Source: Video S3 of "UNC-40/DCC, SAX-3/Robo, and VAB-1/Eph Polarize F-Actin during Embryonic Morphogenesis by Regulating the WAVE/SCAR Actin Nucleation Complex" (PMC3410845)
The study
The authors film living C. elegans embryos while the epidermis spreads to enclose the body, and test what guidance signals best known from axons (netrin, Robo and Eph pathways) do to filamentous actin (F-actin) in the epidermal cells.

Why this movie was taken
It compares protrusions of migrating cells across genotypes. F-actin is marked by an epidermis-specific transgene, the VAB-10 actin-binding domain fused to GFP (grey; brighter means more signal). Six labelled panels, top row: wild type; gex-3(zu196), lacking a component of the WAVE/SCAR actin nucleation complex; unc-40(n324), netrin receptor mutant. Bottom row: unc-6(ev400), netrin mutant; sax-3(ky123), Robo receptor mutant; vab-1(dx31), Eph receptor mutant. Cells at the top at the start include the Leading Cells of the ventral epidermal row; ventral is down. Cells at the centre in some panels are dorsal epidermal cells. Spinning-disc confocal imaging at 23°C, one image every 2 min; the printed clock runs from 0 to 46 min. How its zero relates to embryo age is not stated. No scale bar.

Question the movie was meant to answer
How do protrusions form, last and retract in each genotype, and do the cells change position?

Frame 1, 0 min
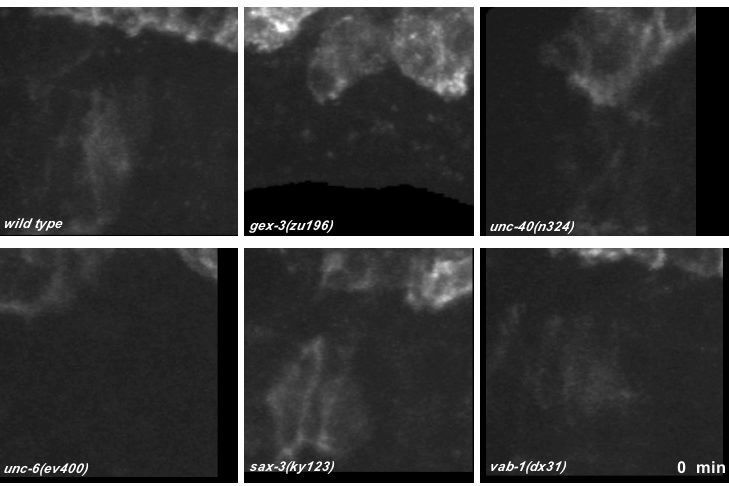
The ventral epidermis is poised to spread over the embryo's belly. In *C. elegans*, epidermal cells arise dorsally, and the ventral row then crawls around both sides over the neuroblasts to meet at the midline. Leading Cells go first, and other work shows that their protrusions depend on branched actin built by Arp2/3, which WAVE/SCAR activates downstream of Rac [PMC7710025]. GEX-3 is part of that WAVE complex. Netrin (UNC-6), its receptor UNC-40, the Robo receptor SAX-3 and the Eph receptor VAB-1 could tell cells where, when or how strongly to build actin, and the mutants test this.

VAB-10-ABD::GFP reports F-actin only in epidermis, so the dark ground ahead of the cells probably holds unlabelled neuroblasts. The wild-type ventral row shows a continuous, actin-rich, slightly ragged margin, with no long protrusion yet. The gex-3 cells are also rich in F-actin, so losing GEX-3 does not abolish filaments, but their fronts are rounded and lobed. The unc-40 cell tapers to an actin-dense ventral tip, while the unc-6 front is faint and blunt. Only the ventral edge of the sax-3 and vab-1 rows is in view. The dimmer cells ahead of them, as in wild type, are dorsal cells, probably seen through the embryo on its far side, with sharp actin-rich borders in sax-3. One frame cannot reveal protrusion dynamics, and differences in starting stage or focal plane could mimic genotype effects.

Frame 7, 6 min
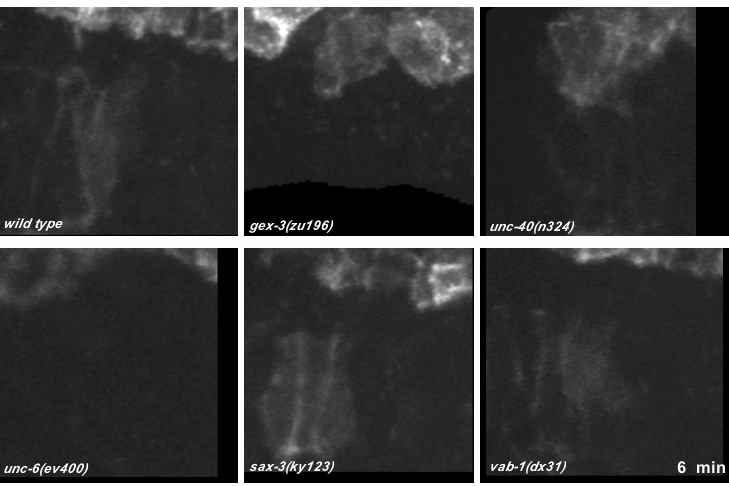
The wild-type ventral cells have begun sending F-actin into protrusions. Short projections break the margin by 2 min, several are present by 4 min, and by 6 min one thin process reaches clearly ventrally, while the cell bodies have advanced little. Protrusion therefore precedes most of the movement, probably as polymerization pushes the membrane out before adhesion and traction can pull the cell forward.

The gex-3 cells build no comparable processes. In one, F-actin gathers into intense foci near the ventral tip at 2 min and disperses by 6 min as its front rounds up and draws back slightly. Filaments can thus reorganize without WAVE, perhaps through contraction or another nucleator, but this does not produce outward growth.

The unc-40 tip changes shape without net advance, and the unc-6 front stays blunt. In sax-3, F-actin concentrates at one ventral cell's borders, whereas vab-1 keeps a low, ragged margin. Dorsal cell borders sharpen in sax-3 and wild type, possibly reflecting cell realignment, though a focal shift could contribute.

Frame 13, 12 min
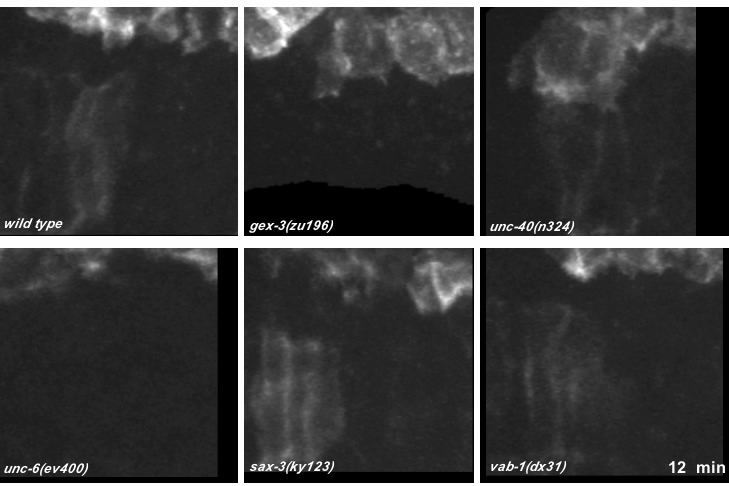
The wild-type ventral cells are cycling through protrusions. The thin process seen at 6 min is gone by 8 min, and by 12 min other cells along the row have put out short, F-actin-rich lobes and projections, with little net advance. Such rapid turnover suggests that actin assembly repeatedly tests the substrate, with only adherent protrusions likely to support traction.

In unc-40, F-actin spreads from the tapered tip into a dense band along a broader front that gains no ground. Actin can therefore accumulate at the leading edge without UNC-40, but is not yet becoming sustained outgrowth. The gex-3 cells show only tiny spikes and a narrow, stationary tongue. The blunt unc-6 front draws back slightly, or leaves focus, while small F-actin foci appear at the margin beside it at 10 and 12 min, a first sign of local assembly without netrin.

At one site in vab-1, F-actin gathers from 8 min and stays bright through 12 min as the margin bulges ventrally, so local protrusion does not require VAB-1. In sax-3, cortical F-actin rearranges and the ragged front extends only modestly.

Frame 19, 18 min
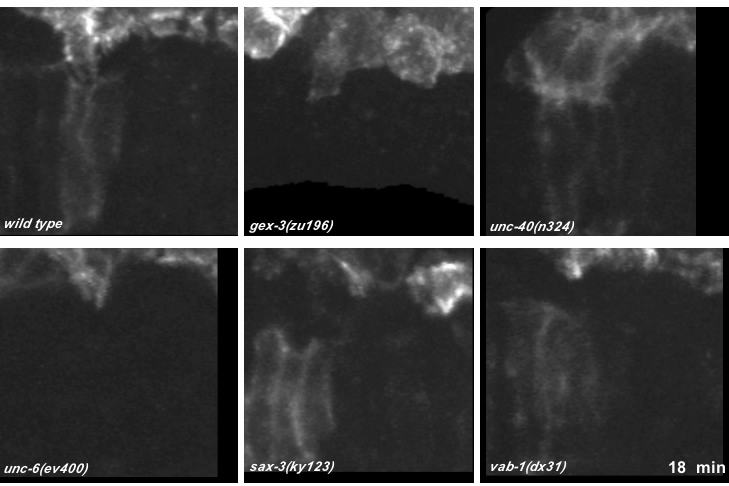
The wild-type ventral epidermis has shifted from brief probing to strong local outgrowth. Its F-actin gathers into a broad lobe by 14-16 min, then by 18 min a thick, actin-rich protrusion extends well ventral of its neighbours. This fast step probably reflects concentrated branched-actin assembly that has gained a foothold, though its staying power is untested. It now meets the faint dorsal cell outlines in projection, which need not mean contact.

The unc-6 cells show that netrin is not essential for protrusion: a thin process appears at 14 min, lengthens by 16 min and widens into an actin-rich wedge by 18 min. It grows from the site of the earlier foci, beside the blunt front, which itself stays blunt, so protrusion here is the work of one part of the row.

The unc-40 cells maintain their dense ventral actin band without advancing, so accumulation and outgrowth remain uncoupled there. Their clearest outgrowth is a small, dimmer process at the band's side, pointed at 16 min and rounded at 18 min, which reaches along the body axis instead of ventrally. The gex-3 cells keep a short, stationary tongue, perhaps the most that weak or WAVE-independent pushing can sustain. F-actin rearranges strongly in sax-3 cells, and the vab-1 bulge persists, but neither front gains much ground.

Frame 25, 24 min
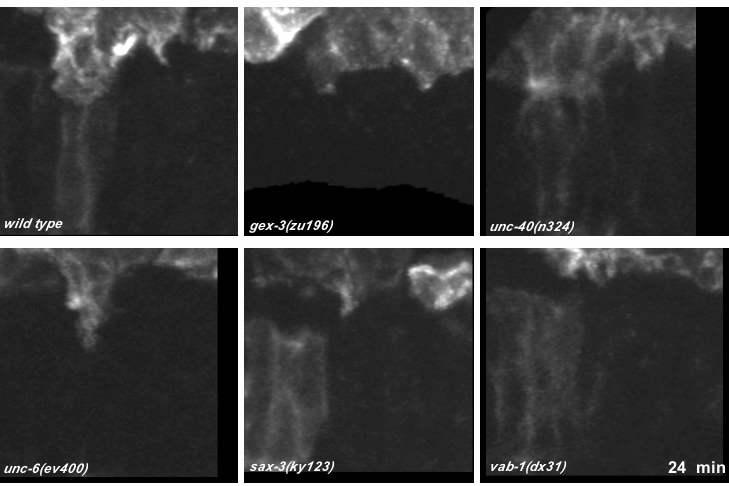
The wild-type epidermis is turning protrusion into advance. The outgrowth seen at 18 min does not collapse: it thickens by 20 min, and by 24 min a broad, rounded front with a mesh of F-actin has moved farther ventrally. This supports the foothold suggested earlier, with traction probably drawing cell material in behind the protrusion. An intense F-actin focus appears beside it at 22 min and compacts by 24 min, perhaps through local contraction, while a neighbour sends out a pointed process.

The unc-6 wedge holds through 20 min, then lengthens by 24 min, so a protrusion can persist and grow without netrin. The unc-40 band instead condenses to a focus at one side with no gain, although a neighbour forms a short projection.

The gex-3 tongue shortens, regrows and shortens again, while F-actin intensifies in an adjacent cell, again uncoupled from advance. In sax-3 a thin process extends slightly; the vab-1 bulge gives way to several short projections with little net gain.

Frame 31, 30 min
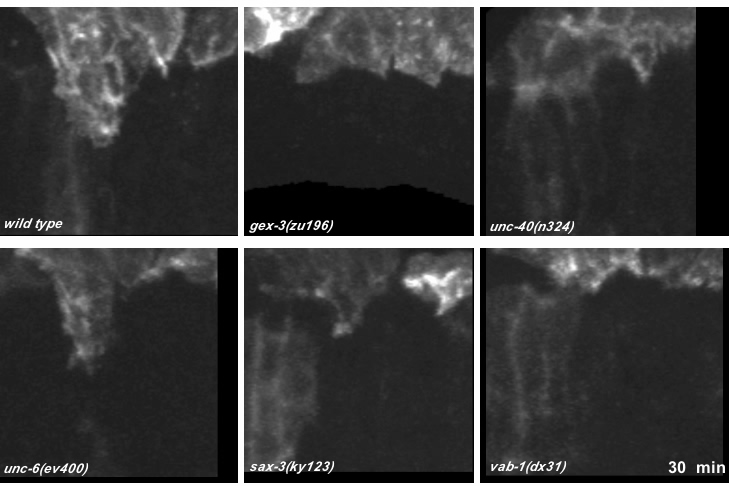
The wild-type ventral epidermis is now advancing as a sheet. The leading front moves ventrally in each interval, and F-actin-rich cell material broadens behind it into a wedge while neighbouring cells also move into view. Bright foci lie near the advancing front at 28 and 30 min, probably sites of fresh assembly or of filaments under tension. The intense lateral focus seen at 24 min is gone by 26 min, so it was transient.

The unc-6 wedge widens before its tip gains by 28-30 min, so cell material can follow a protrusion without netrin. A faint labelled strand comes into view ventral of it from 28 min, possibly a cell of the opposite flank. The sax-3 process also becomes productive: it lengthens, its base broadens and F-actin gathers at its tip.

In unc-40, the dense ventral band still gains no ground. The neighbour's projection persists and extends slightly: its F-actin condenses into an intense tip at 28 min, then reopens along its edges by 30 min. The gex-3 tongue shortens and broadens into a blunt lobe, and the adjacent bright cell draws back, though by no more than its front has fluctuated before. The vab-1 projections keep remodelling into a broader lobe, with little net advance.

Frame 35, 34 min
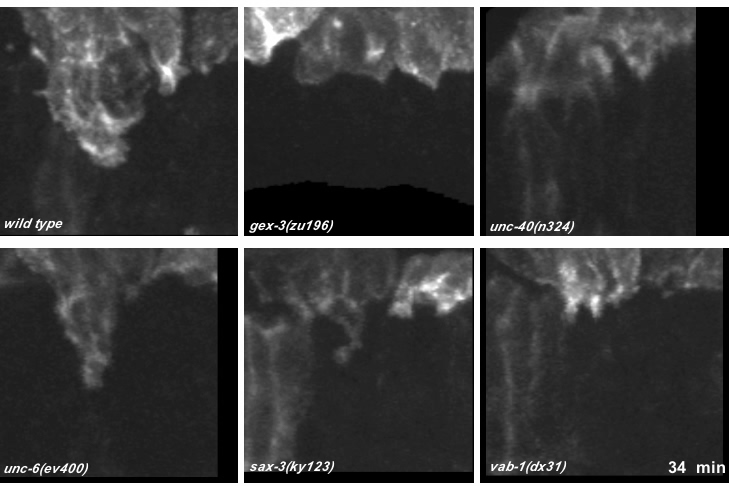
The wild-type leading front makes one more large advance, by 32 min, then nearly stops as its actin changes layout. Lengthwise F-actin bundles behind the front at 32 min give way by 34 min to curved bands behind a dense leading lobe, and its flanks broaden. This resembles a protrusive zone backed by contractile arcs, but one band follows the ventral edge of a darker neighbouring cell and may be that cell's own cortex; myosin is not labelled. Another neighbour concentrates F-actin in its process, which thickens and extends slightly.

The unc-6 tip lengthens by 32 min and then holds, with a broad base behind it and the faint strand still ventral of it. The sax-3 process keeps extending as a hooked strand with a knobbed, dimmer end, so at this moment its reach outruns the cell material behind it. The vab-1 cells intensify their F-actin and send several blunt spikes ventrally with a modest gain, their clearest so far.

The gex-3 cells form bright internal foci, not at the edge, and do not advance. In unc-40, F-actin again spreads, recondenses and forms an arc near the neighbour, without gaining ground.

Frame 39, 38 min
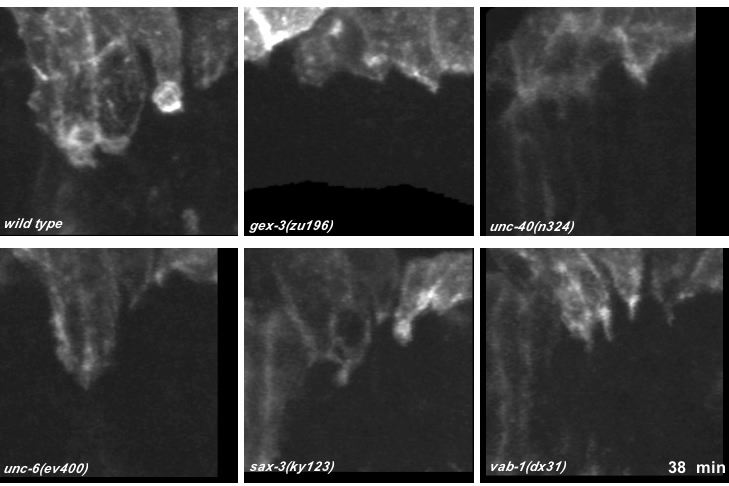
The wild-type leading front holds its position while its actin is rebuilt. F-actin packs into a dense cap by 36 min, then opens by 38 min into a ring behind a small tip, with no net ventral gain. The neighbouring process keeps extending and swells into a rounded end with an F-actin rim, perhaps a remodelling adhesion or a membrane ruffle folding over. A faint patch moving up from the ventral side could be a cell from the opposite flank.

The unc-6 tip lengthens briefly and returns, but its wedge fills out, so cell material keeps catching up. At its longest, at 36 min, the tip almost reaches the faint labelled material ventral of it, so this cell may be arriving near the midline. In sax-3 an F-actin loop joins the knobbed strand to the cell margin, which now reaches down to it, so cell material is following; an adjacent cell also extends a process. The vab-1 cells make their largest gain so far: spikes lengthen, a lobe fills in behind, and neighbours form points, suggesting late or slow advance rather than failure.

The gex-3 foci shift without advance. The main unc-40 band keeps its F-actin and stays put, although its neighbour's projection gains slightly.

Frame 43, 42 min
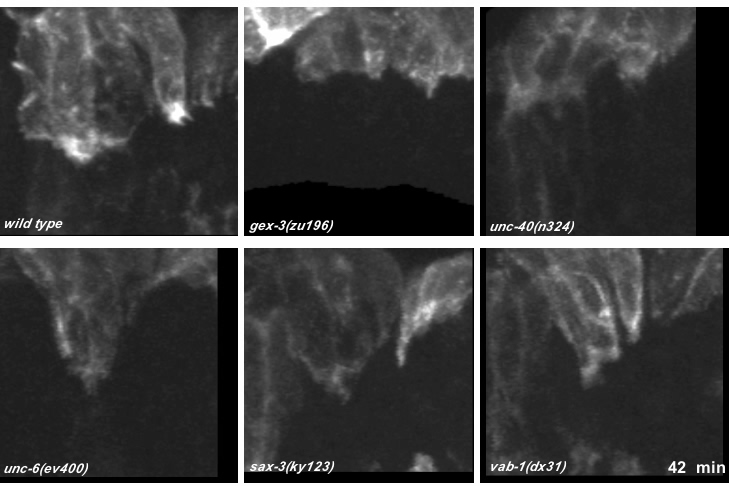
The wild-type epidermis is broadening its front instead of lengthening it. The F-actin ring opens out into a dense band along a flatter margin, and short spikes line one flank, but the tip gains nothing. In the neighbour, the rounded F-actin end condenses by 40 min and then sprouts a forked tip slightly further ventrally, so it was remodelling into new protrusion, not retracting. More faint patches appear on the ventral side, and similar ones enter in sax-3 and vab-1, which fits opposite-flank cells nearing the midline, though no contact is visible.

The vab-1 cells advance most. Their spikes merge into elongated lobes with F-actin-rich borders, so separate protrusions are becoming cell movement without VAB-1. In sax-3, the margin absorbs the knobbed strand and advances, while the adjacent cell's process lengthens and sharpens. The unc-6 tip gains little as its wedge widens.

The unc-40 neighbour's point blunts into a spiky lobe and the main band stays put. The gex-3 cells produce only a small spike.

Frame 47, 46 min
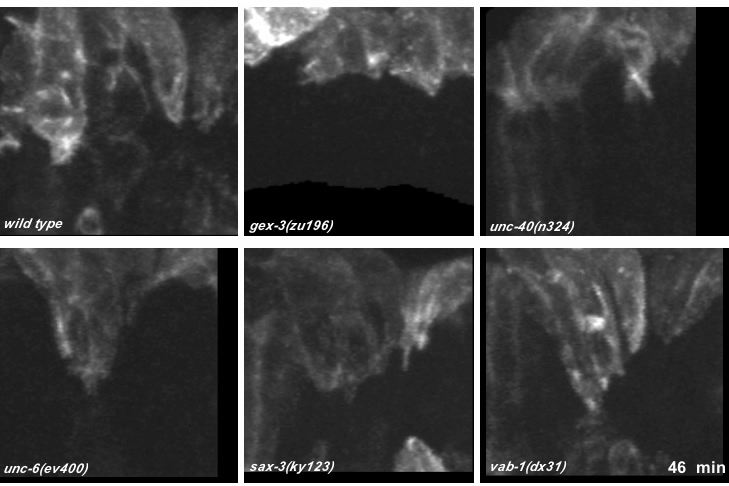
The two flanks of the wild-type embryo probably come together in this interval. The brightest leading cell narrows its F-actin band to a compact tip backed by a ring like that at 38 min, with almost no net ventral gain. The darker cell beside it does not clearly withdraw: its domed outline stays while the F-actin band along its ventral edge fades to about half. Faint outlines of other cells now lie directly against that edge, edge to edge by 46 min. They are probably opposite-flank cells, and the fading may mean that protrusive actin is dismantled on arrival, though overlap in depth could mimic contact. The neighbour's F-actin focus rounds up at 44 min and then disperses along the cell's edges, leaving a smoother point.

The vab-1 cells still advance. A dark gap separates their tip from faint ventral material at 44 min and is closed in projection by 46 min, while an intense F-actin bar builds inside the cell, well behind its tip. The sax-3 margin broadens without further gain while the adjacent process splits into prongs, and an actin-rich cell, probably from the opposite flank, approaches.

In unc-40, the neighbour's lobe sharpens into a longer, actin-rich process, while the main band stays put with its F-actin densest at one corner. The gex-3 cells make only short spikes, so protrusion stays weakest without this WAVE component. The unc-6 image is unchanged from 42 min, a held image, so it cannot show a stall.

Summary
The ventral epidermis encloses the embryo by turning F-actin assembly into protrusion, then drawing cell material in behind. In wild type, protrusions cycled without much gain until about 12 min. A thick one formed at 14-18 min, persisted, and became a front advancing as a sheet until about 32 min. The front then held while its F-actin rearranged into rings, bands and a compact tip, as neighbours kept extending; by 44-46 min faint cells, probably of the opposite flank, lay against it.

The unc-6 cells made a lasting wedge from 14 min, whose tip stopped gaining after 36 min, near faint material from the ventral side. The sax-3 process lengthened from 24 to 42 min and the margin filled in around it. The vab-1 cells probed with little gain until about 30 min, then advanced strongly: if the panels share a scale, as fast as wild type had, about 14 min later. The main unc-40 cells kept a dense F-actin band that gained no ground ventrally, while their neighbour protruded slightly. The gex-3 cells kept abundant F-actin but made only short spikes and a tongue. This fits other work in which WAVE activates Arp2/3 [PMC7710025], with traction and contraction probably doing the rest. Wild type and vab-1 closed the gap in projection; a midline junction was not resolved.

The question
Partly answered. Wild-type protrusions first came and went (6-12 min); one then persisted and the cells moved (18-32 min). The gex-3 protrusions stayed short and reversible, with no net migration (0, 30, 46 min). In unc-40, the main front gained nothing ventrally but its cells drifted along the body axis, and a neighbour's process gained little, much of it after 42 min. In unc-6, a protrusion persisted and its cell filled in behind (18-38 min); its image is frozen from 42 min. The sax-3 front moved at 24-42 min, the vab-1 front at 30-46 min. So only gex-3 and the main unc-40 cells clearly failed to advance. One embryo per genotype, unmatched in stage or view, cannot establish typical rates, lifetimes or final enclosure.

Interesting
1. Wild-type F-actin forms rings at paused tips (38, 46 min), and a neighbour's rounded end at 38 min later sprouts a fork. A bright ring also appears briefly at a gex-3 tip (2 min), so rings may not need WAVE. These could be remodelling adhesions or folding ruffles. The rings are clear, their nature is a guess; co-imaging α-catenin, myosin and a membrane marker would test it.

2. F-actin persists without advance in unc-40 (a band) and gex-3 (foci away from the edge). Assembly may be mislocalized, or uncoupled from adhesion. The fault could also lie in the substrate: a review places UNC-40, VAB-1 and SAX-3 activity in the ventral neuroblasts, with UNC-40 and VAB-1 also in ventral epidermis [PMC13072950]. Confidence is moderate for the pattern, low for the cause; tagged Arp2/3 and myosin, and epidermal versus neuroblast rescue, could separate these.

3. Faint dorsal cell outlines shift along the body axis in wild type, unc-40, sax-3 and vab-1, by roughly an eighth to a quarter of a panel, but the gex-3 ventral cells hardly shift. In unc-40 the ventral cells drift the same way, which suggests that much of the body moves together. Rolling about the long axis would instead move outlines dorsoventrally. Epidermal flow toward one end, dorsal intercalation or the embryo sliding could each contribute. The shift is clear, its cause is not; tracking junctions and nuclei in 3D would decide.

